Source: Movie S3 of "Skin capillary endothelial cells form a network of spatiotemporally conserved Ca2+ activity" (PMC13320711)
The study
The authors use two-photon microscopy to film calcium in the endothelial cells of the capillary plexus in palmoplantar (hairless) skin of living, anaesthetised adult mice, and return to the same regions later.

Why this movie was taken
It is part of the basic description of unperturbed skin, with no drug or injury. Genotype: VECadCreER; Rosa26-CAG-LSL-GCaMP6s; LSL-H2B-mCherry, induced with tamoxifen. Endothelial cells express the calcium sensor GCaMP6s (green, brighter when calcium rises) and H2B-mCherry in nuclei (magenta). Left: Day 0. Right: the same region on Day 14. Each recording is 300 frames at 3.44 s/frame (17 min 12 s); a clock is printed at lower right, probably min:s. Scale bar 20 µm. After the timelapse, the movie shows a still maximum intensity projection of GCaMP6s over the recording for each day, in a fire colour table (blue low, white high); this part has no time axis.

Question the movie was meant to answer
How does calcium activity in individual endothelial cells on Day 14 compare with that in the same cells on Day 0?

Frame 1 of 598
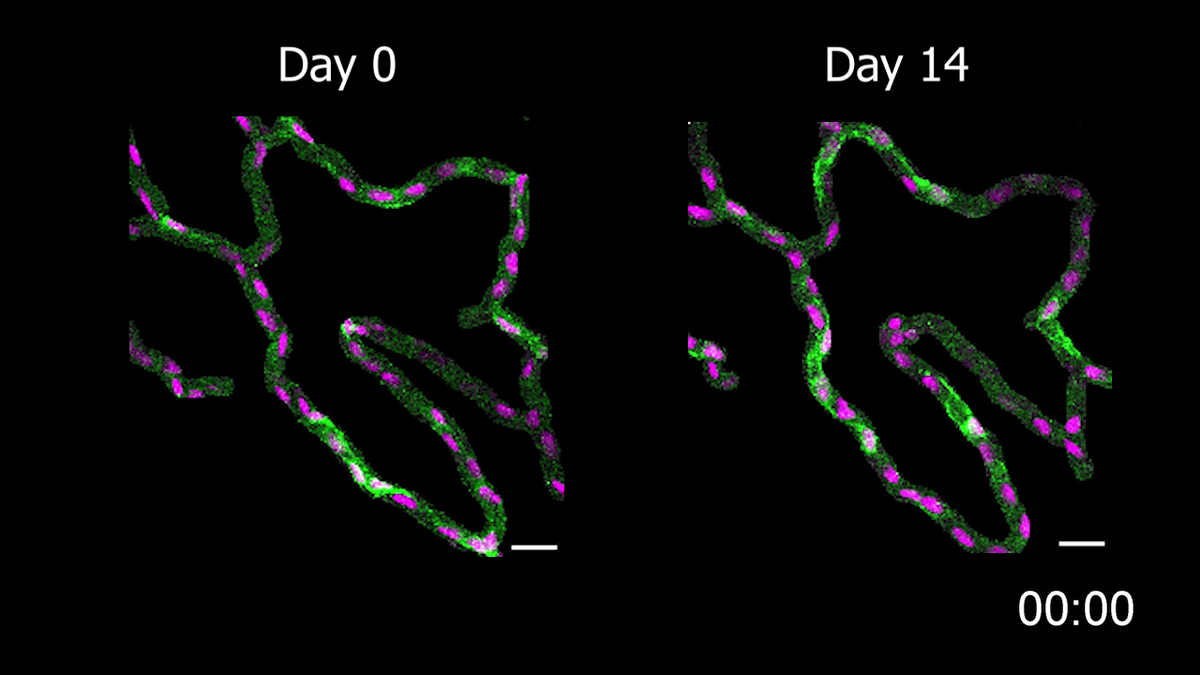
The system is a capillary plexus in resting skin: endothelial cells joined end to end and side by side into thin tubes, with H2B-mCherry marking their elongated nuclei along the walls. From other work, endothelial calcium rises when the ER releases it through IP3 receptors or when it enters through plasma-membrane channels, some sensitive to flow or stretch. Pumps then clear it, and the signal helps control nitric oxide production, junctions and growth. GCaMP6s reports these rises, so the experiment asks whether each cell keeps its own activity pattern over two weeks.

The network has kept its plan from Day 0 to Day 14, with the same junctions, long outer limb and inner hairpin. Its cells also seem to have stayed in place: about nineteen nuclei along the outer limb, round the bend and up the inner limb follow one another in the same order, with the same pattern of close pairs and gaps, so individual cells can probably be paired there. At the hairpin tip the nuclei are bunched more tightly on Day 14 and pairing is less sure.

At 00:00 calcium is uneven on both days. Most cells are dim, while a few adjacent cells or short segments are bright: on Day 0 low on the outer limb and at its bend, on Day 14 higher on that limb and partway along the hairpin. This could mean different cells are active, or the same cells caught at different phases. Reporter level may also differ between cells, so only changes over time will identify true signalling.

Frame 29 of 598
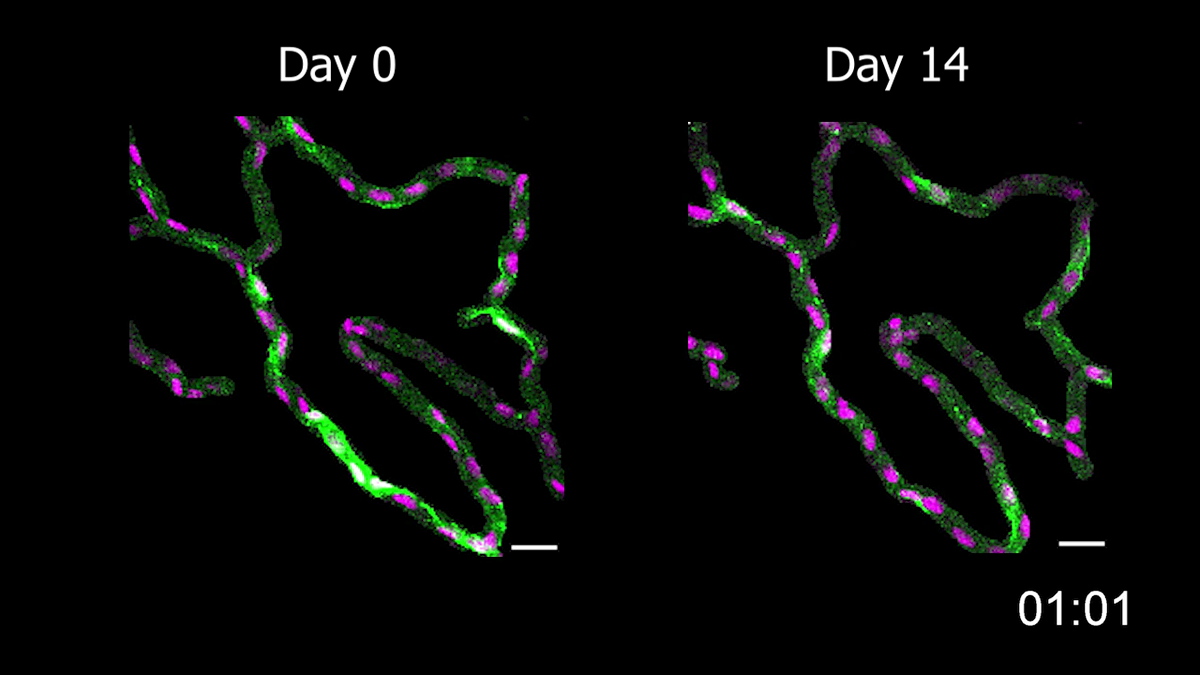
The endothelial cells are signalling in repeated, local calcium episodes, so much of the unevenness at 00:00 was phase rather than fixed reporter level. On Day 0 most cells low on the outer limb fall to baseline by 00:30, then rise almost together by 00:41, brighter than before, and stay high through 01:01. The cells at the bend lead: they dim by 00:10 and are bright again from 00:24. The rise then appears in the lowest cell of the limb group at about 00:37 and in the upper ones by 00:41–00:44, and the cells in between brighten too, though less. That order fits a signal moving up from the bend, through gap junctions or a diffusible messenger, but a stimulus reaching the cells at slightly different times would look the same. The slow decay of GCaMP6s may merge rapid spikes into this plateau.

On Day 14 activity shifts among cells of the inner limb near 00:10–00:20, while the mid-outer limb brightens repeatedly. The lower outer segment shows only a brief pulse in its upper cells near 00:44 and no comparable plateau yet, but one minute is too short to say its pattern has changed.

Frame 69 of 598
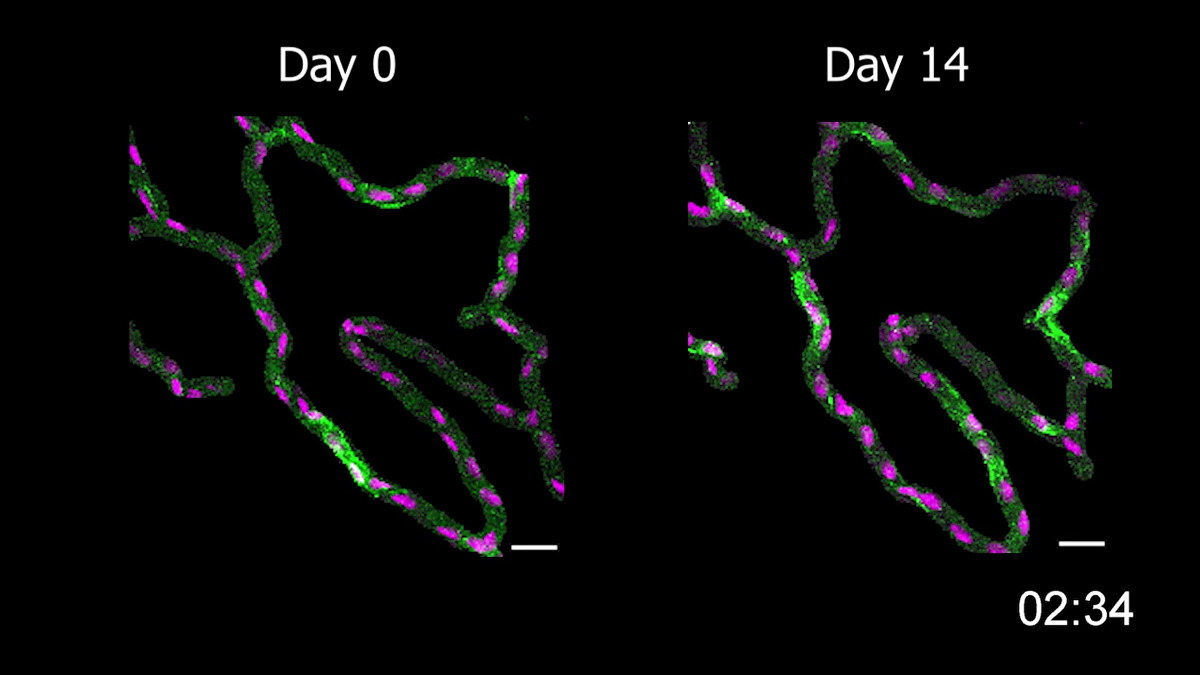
The endothelial cells now show two kinds of calcium behaviour: a long plateau and shorter, repeated pulses. On Day 0 the group low on the outer limb stays high until about 02:17, then shrinks to a core of cells by 02:34 as the cells toward the bend return to baseline. Holding calcium up for well over a minute probably needs continued entry or closely spaced ER release.

On Day 14 the strongest outer-limb activity lies higher: cells below the upper junction surge at 01:36–01:46, rest, and one surges again at 02:38. The matching lower limb gives only brief pulses, near 01:05 and 01:39–01:46. The bend cells pulse twice, around 01:19 and 01:56, with a quiet gap. Mid-inner-limb cells rise by 02:03, and by 02:34 the signal extends into neighbours toward the bend. This fits slow cell-to-cell spread, though independent firing is possible. Such staggered timing argues against one flow change driving every cell.

The cells at the short spur on the opposite vessel pulse repeatedly on both days, making them candidates for retained activity, while the lower limb so far differs in duration.

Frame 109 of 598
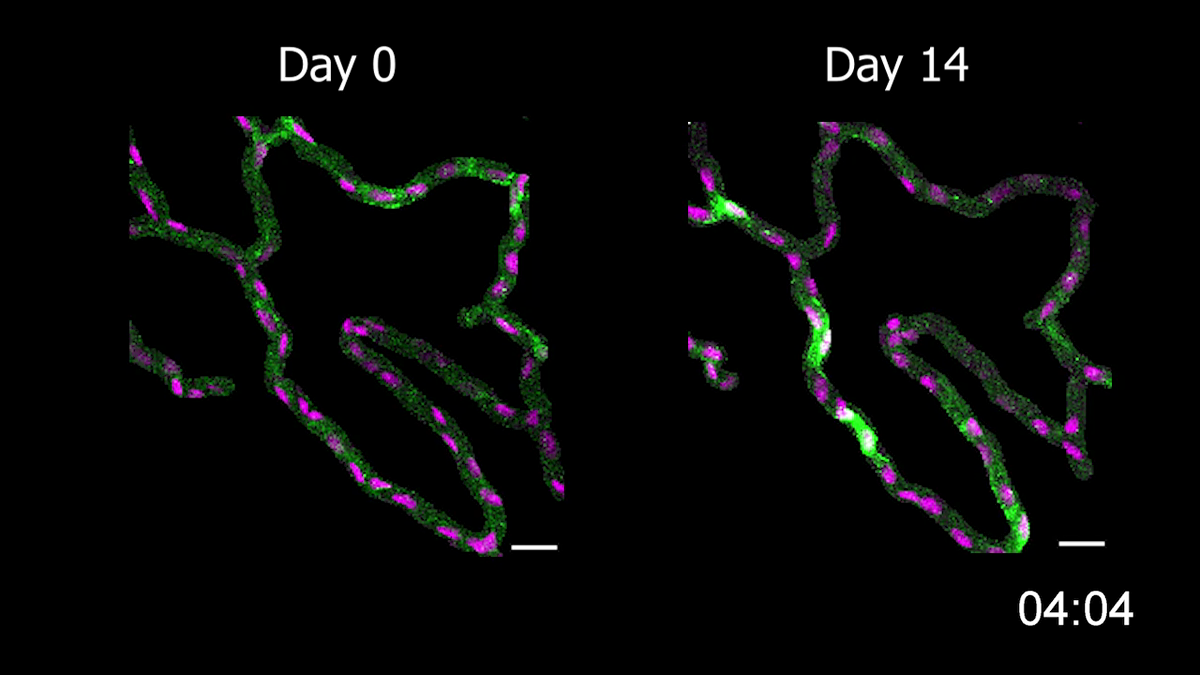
The endothelial cells keep switching individually, and the active site on the lower outer limb has now changed over. On Day 0 the sustained group weakens from about 02:48 and is near baseline by 03:09, so calcium clearance finally outpaced supply, perhaps as store release or entry ended. Its cells then pulse one after another down the limb: the upper two at 03:16–03:26, the next at 03:29, the lowest at 03:40 and cells near the bend at 03:43, before all fall quiet by 03:50. This stepwise order fits a relay, although neighbours recovering at different times could mimic it.

On Day 14 two neighbouring cells, whose nuclei match the upper part of that group, brighten modestly at 03:36, dip at 03:50 and surge by 03:57–04:04. That weakens the earlier contrast in duration, since these cells can also respond strongly on Day 14. The mid-outer cells just above stay active almost throughout, with peaks shifting between neighbours.

The Day 14 bend pulses near 02:48, 03:19 and 04:04. The first and last follow inner-limb activity, which fits spread, but the 03:19 pulse has no such precursor, so local triggering probably contributes. A single spindle-shaped inner-limb cell flares at 03:50 and fades by 04:04.

The spur cells fire again on both days, strengthening them as candidates for retained activity.

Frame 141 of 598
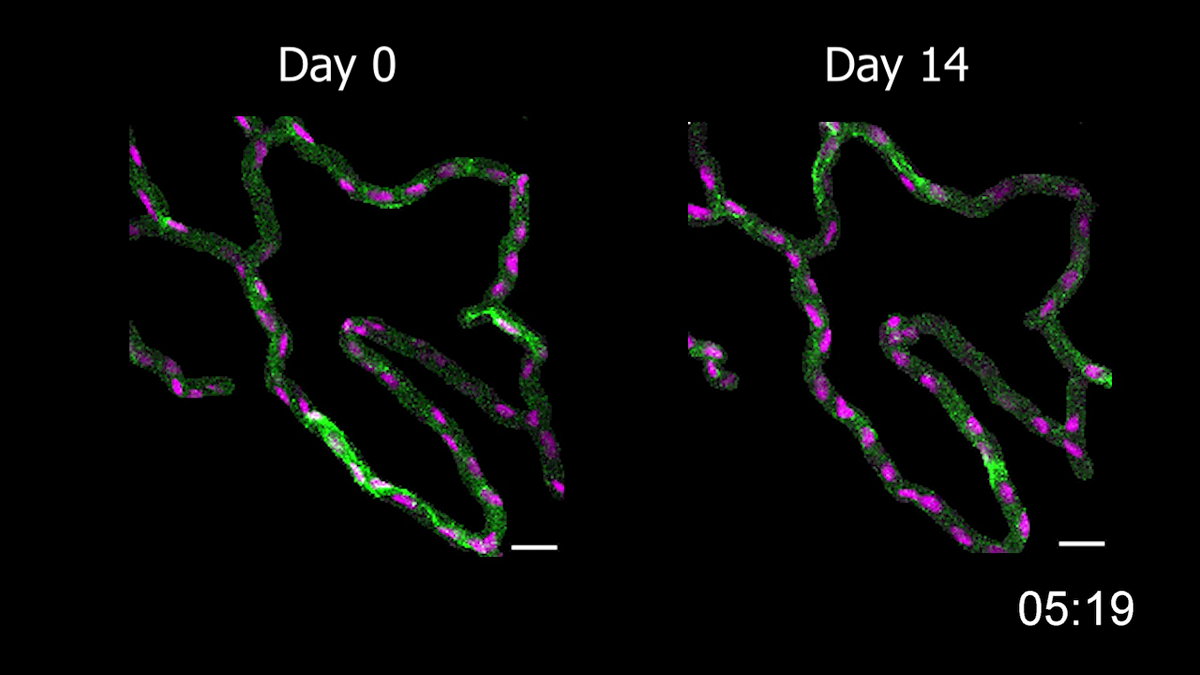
The endothelial cells of the lower outer limb on Day 0 are now re-firing, so the end of their long plateau was a pause, not exhaustion. The lowest cell of the group leads at 04:11, the others follow between 04:18 and 04:28, and all are back near baseline by 04:52. The next episode begins at two places: an upper cell brightens from 04:59 to 05:06, the lowest cell by 05:09, and the cell between them joins last, at 05:13–05:16, until by 05:19 the rise reaches most of the way to the bend. One leading cell cannot explain that order. Two triggers that spread toward each other, or a shared stimulus acting on cells whose stores have refilled, fit better.

On Day 14 the paired surge on the outer limb clears by about 04:21. As it fades, cells nearer the junction brighten (04:18–04:31), but the limb is quiet by 04:42, so its near-continuous activity has ended. One cell there then pulses alone at 05:06 and is dim again by 05:19, suggesting a local trigger. The inner limb stays active, with the bright site shifting among neighbours.

The spur region fires on both days, but repeatedly from 04:11 to 05:19 on Day 0 and mainly once, around 04:48, on Day 14: location looks retained, timing less so.

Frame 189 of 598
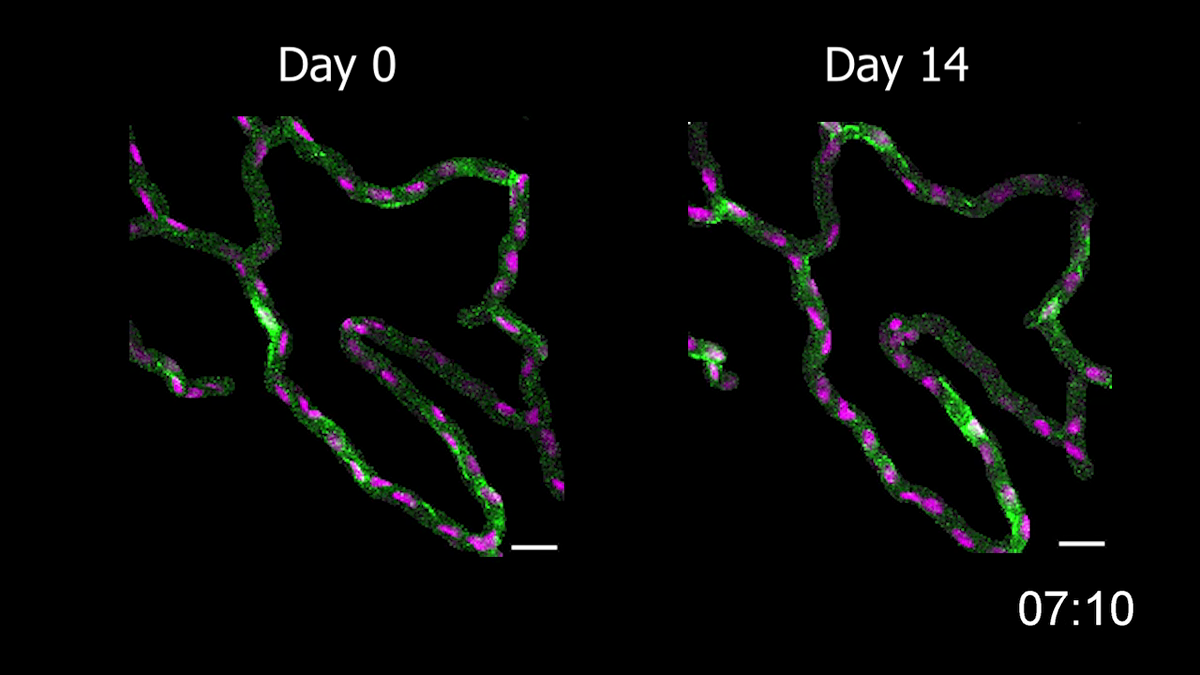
The endothelial cells continue to fire in short, local pulses, and cells at matching places on the two days are now active. On Day 0 the main new event is on the inner limb just above the bend: a cell there rises from 05:23, stays high until about 05:50 and flares again at 06:04, while cells further up join at about 05:44. Its nucleus matches the Day 14 cell that makes the bend bright, so this looks like a retained site. The lower outer limb's second episode fades by about 06:01, shorter than the first, yet its lowest cell fires again at 06:21–06:32. In the same stretch on Day 14, cells around a close pair of nuclei pulse at 05:54 and weakly again at 06:32–06:49. The place stays excitable while duration varies, probably through the balance of store release, refilling and entry.

Just below the upper junction, Day 14 cells surge at 05:40–05:50, pulse briefly at 06:32, surge again at 06:49–06:56 and are dim by 07:03. The cell in about the same position on Day 0 pulses at 05:26 and 06:04 and flares at 07:10.

Cells around the spur fire repeatedly on both days, weakening the earlier contrast in timing.

The Day 14 hairpin tip brightens at 05:37, 06:14 and 06:49 with dim gaps, suggesting a local oscillator, though sampling could hide faster pulses. By 07:10 a spindle-shaped inner-limb cell and the bend are bright together, with a dimmer stretch between them, so spread is unproven.

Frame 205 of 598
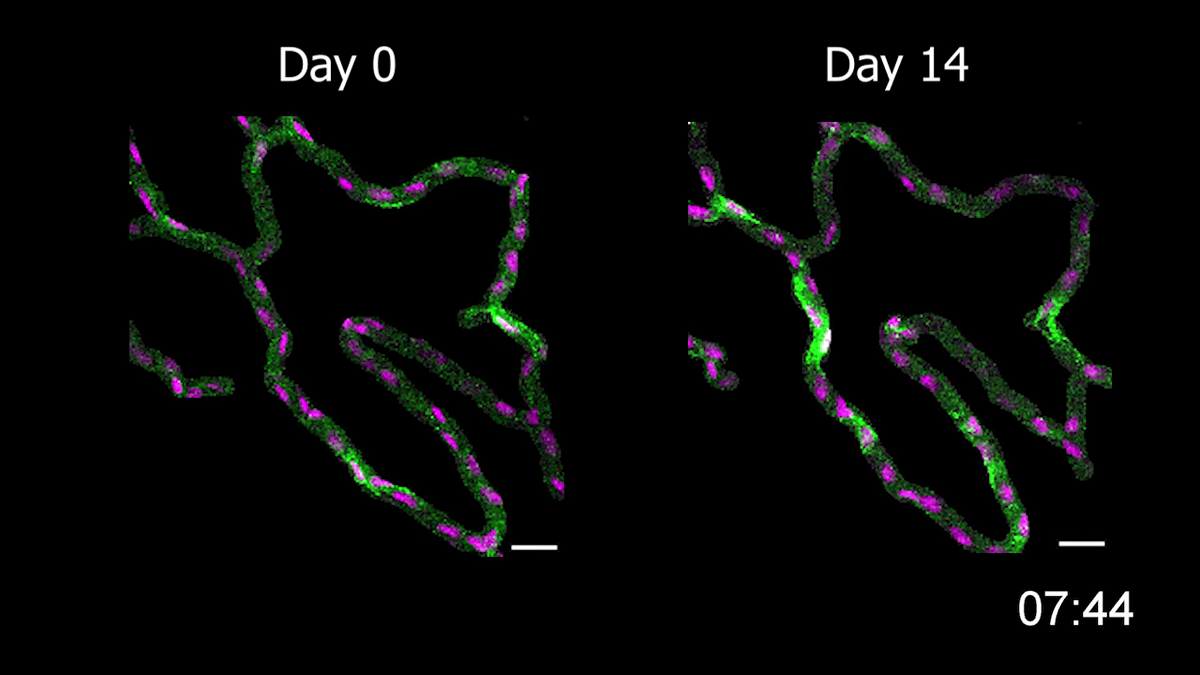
The endothelial cells fire asynchronously in local pulses, most of them brief, and a hotspot on the outer limb recurs at about the same place on both days. On Day 0 the flare below the upper junction has lost about two thirds of its height by 07:16 and is gone by about 07:27, so that cell clears most of its calcium within seconds. On Day 14 cells at roughly that position rise at 07:27, dip by 07:34 and surge at 07:44. A second site further down the limb brightens within a few seconds of both, with a dimmer stretch between them. This suggests shared drive or fast coupling, though two coincidences could be chance.

The Day 14 inner-limb flare fades by 07:16 while the bend stays high and peaks at 07:23, so the bend probably has its own trigger. A usually quiet cell on the far hairpin limb pulses once at 07:34.

On Day 0 the lower outer limb fires again from the top down: as the upper cells fade, the next cell peaks at 07:13 and the lowest at 07:16–07:20, again fitting a relay. The limb lapses at 07:34 and briefly recovers. The inner-limb cell just above the bend flares at 07:13, before the lowest limb cell peaks, so a single wave running on round the bend does not explain both. Spur cells are active on both days, keeping location the better-conserved feature.

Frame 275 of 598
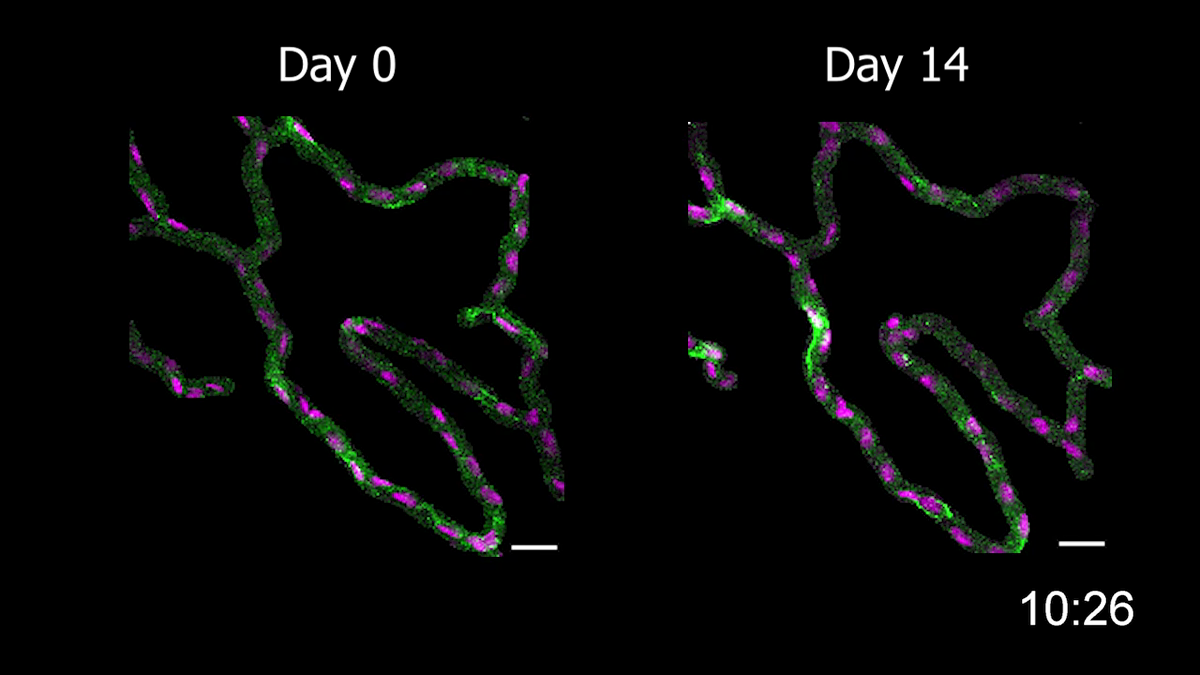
The endothelial cells keep their favoured firing sites, but their calcium rises are only loosely linked. The Day 14 hotspot on the upper outer limb surges again at 09:24–09:34, is quiet at 09:58 while the neighbouring cell below flares, and refires by 10:26. This alternation may reflect refilling after release, or spread between neighbours. The second site further down fires alone at 08:46, joins the hotspot briefly at 09:24–09:27 and stays silent when the hotspot refires, so any coupling between the two is intermittent at best.

On Day 14 inner-limb activity twice precedes a bright bend (07:47 then 08:11–08:18; 09:06–09:44 then 09:55). A cell lying between them is dim in each gap, so separate triggers are more likely than spread.

The Day 0 lower outer limb rests at 08:11, then fires strongly from 08:29. By 09:10 the brightest cell is the lowest one, and the limb quiets by 09:34. The matching Day 14 cells give single short pulses (08:46, 09:10, 09:27) and never join into a group, so they remain able to respond strongly but not to hold calcium up together.

Spur cells remain active on both days. The detached segment's cells fire repeatedly on Day 14 (08:36, 09:13, 09:58) and only weakly, at about 09:44–09:55, on Day 0, so the difference is in how often and how strongly they fire, not in whether they can.

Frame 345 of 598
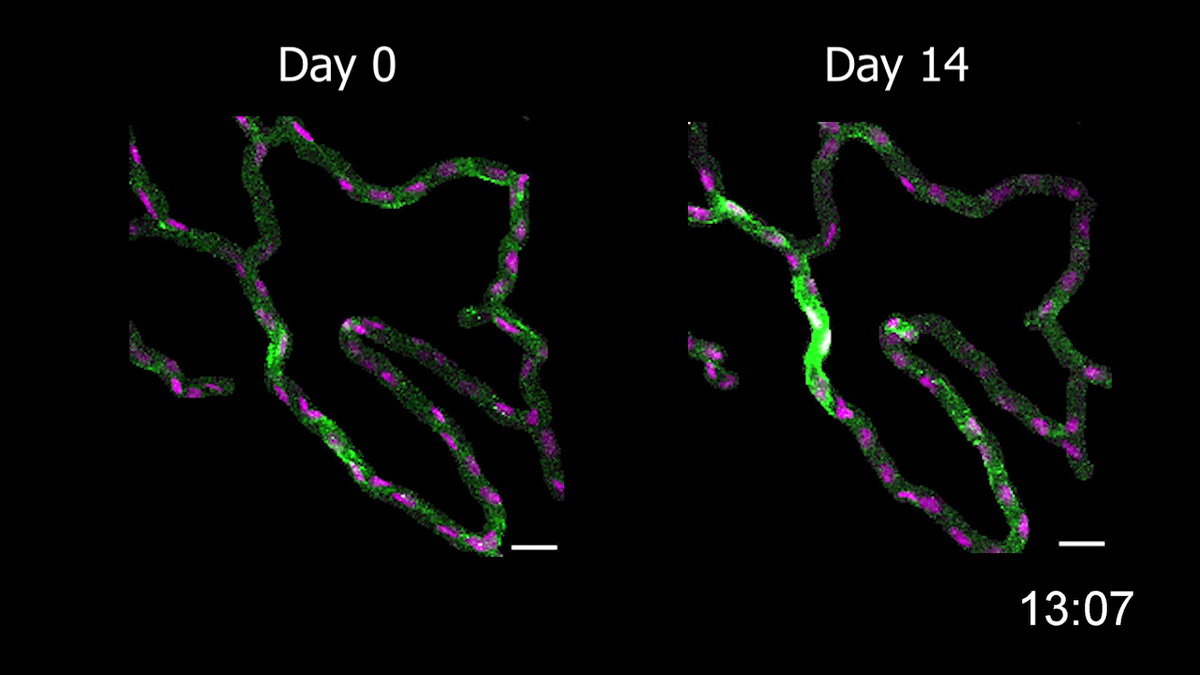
The endothelial cells of the upper outer limb on Day 14 move from isolated pulses to a shared rise, the strongest and widest so far. The hotspot quiets by 11:45, gives a short pulse at 12:12–12:16, rests, and then builds: one cell rises from 12:29, its neighbour toward the junction by 12:43, and the next cells on both sides by about 12:54 and 13:00. This outward order, over roughly half a minute, fits slow recruitment through gap junctions or a diffusible signal. Cells of the branch across the junction brighten at 13:00, and the usually quiet stretch of that branch nearer the junction rises with them, which favours a link with the hotspot. The far end of the branch also fired at 12:02 while the hotspot was at rest, so it has a trigger of its own as well.

On Day 0, a cell at about the same position flares at 12:40, supporting a conserved site with a smaller response. The lower outer limb peaks at 10:32 and again around 10:57, rests, and refires weakly at 13:07, so it still recovers within minutes.

On Day 14 the bend is brightest at 10:57 and 11:48. During the second peak a mid-inner-limb cell rises almost at once, with no clear leader, so no direction of spread can be assigned there.

A Day 0 cell in the detached segment pulses at 11:45, while its Day 14 counterparts fire repeatedly.

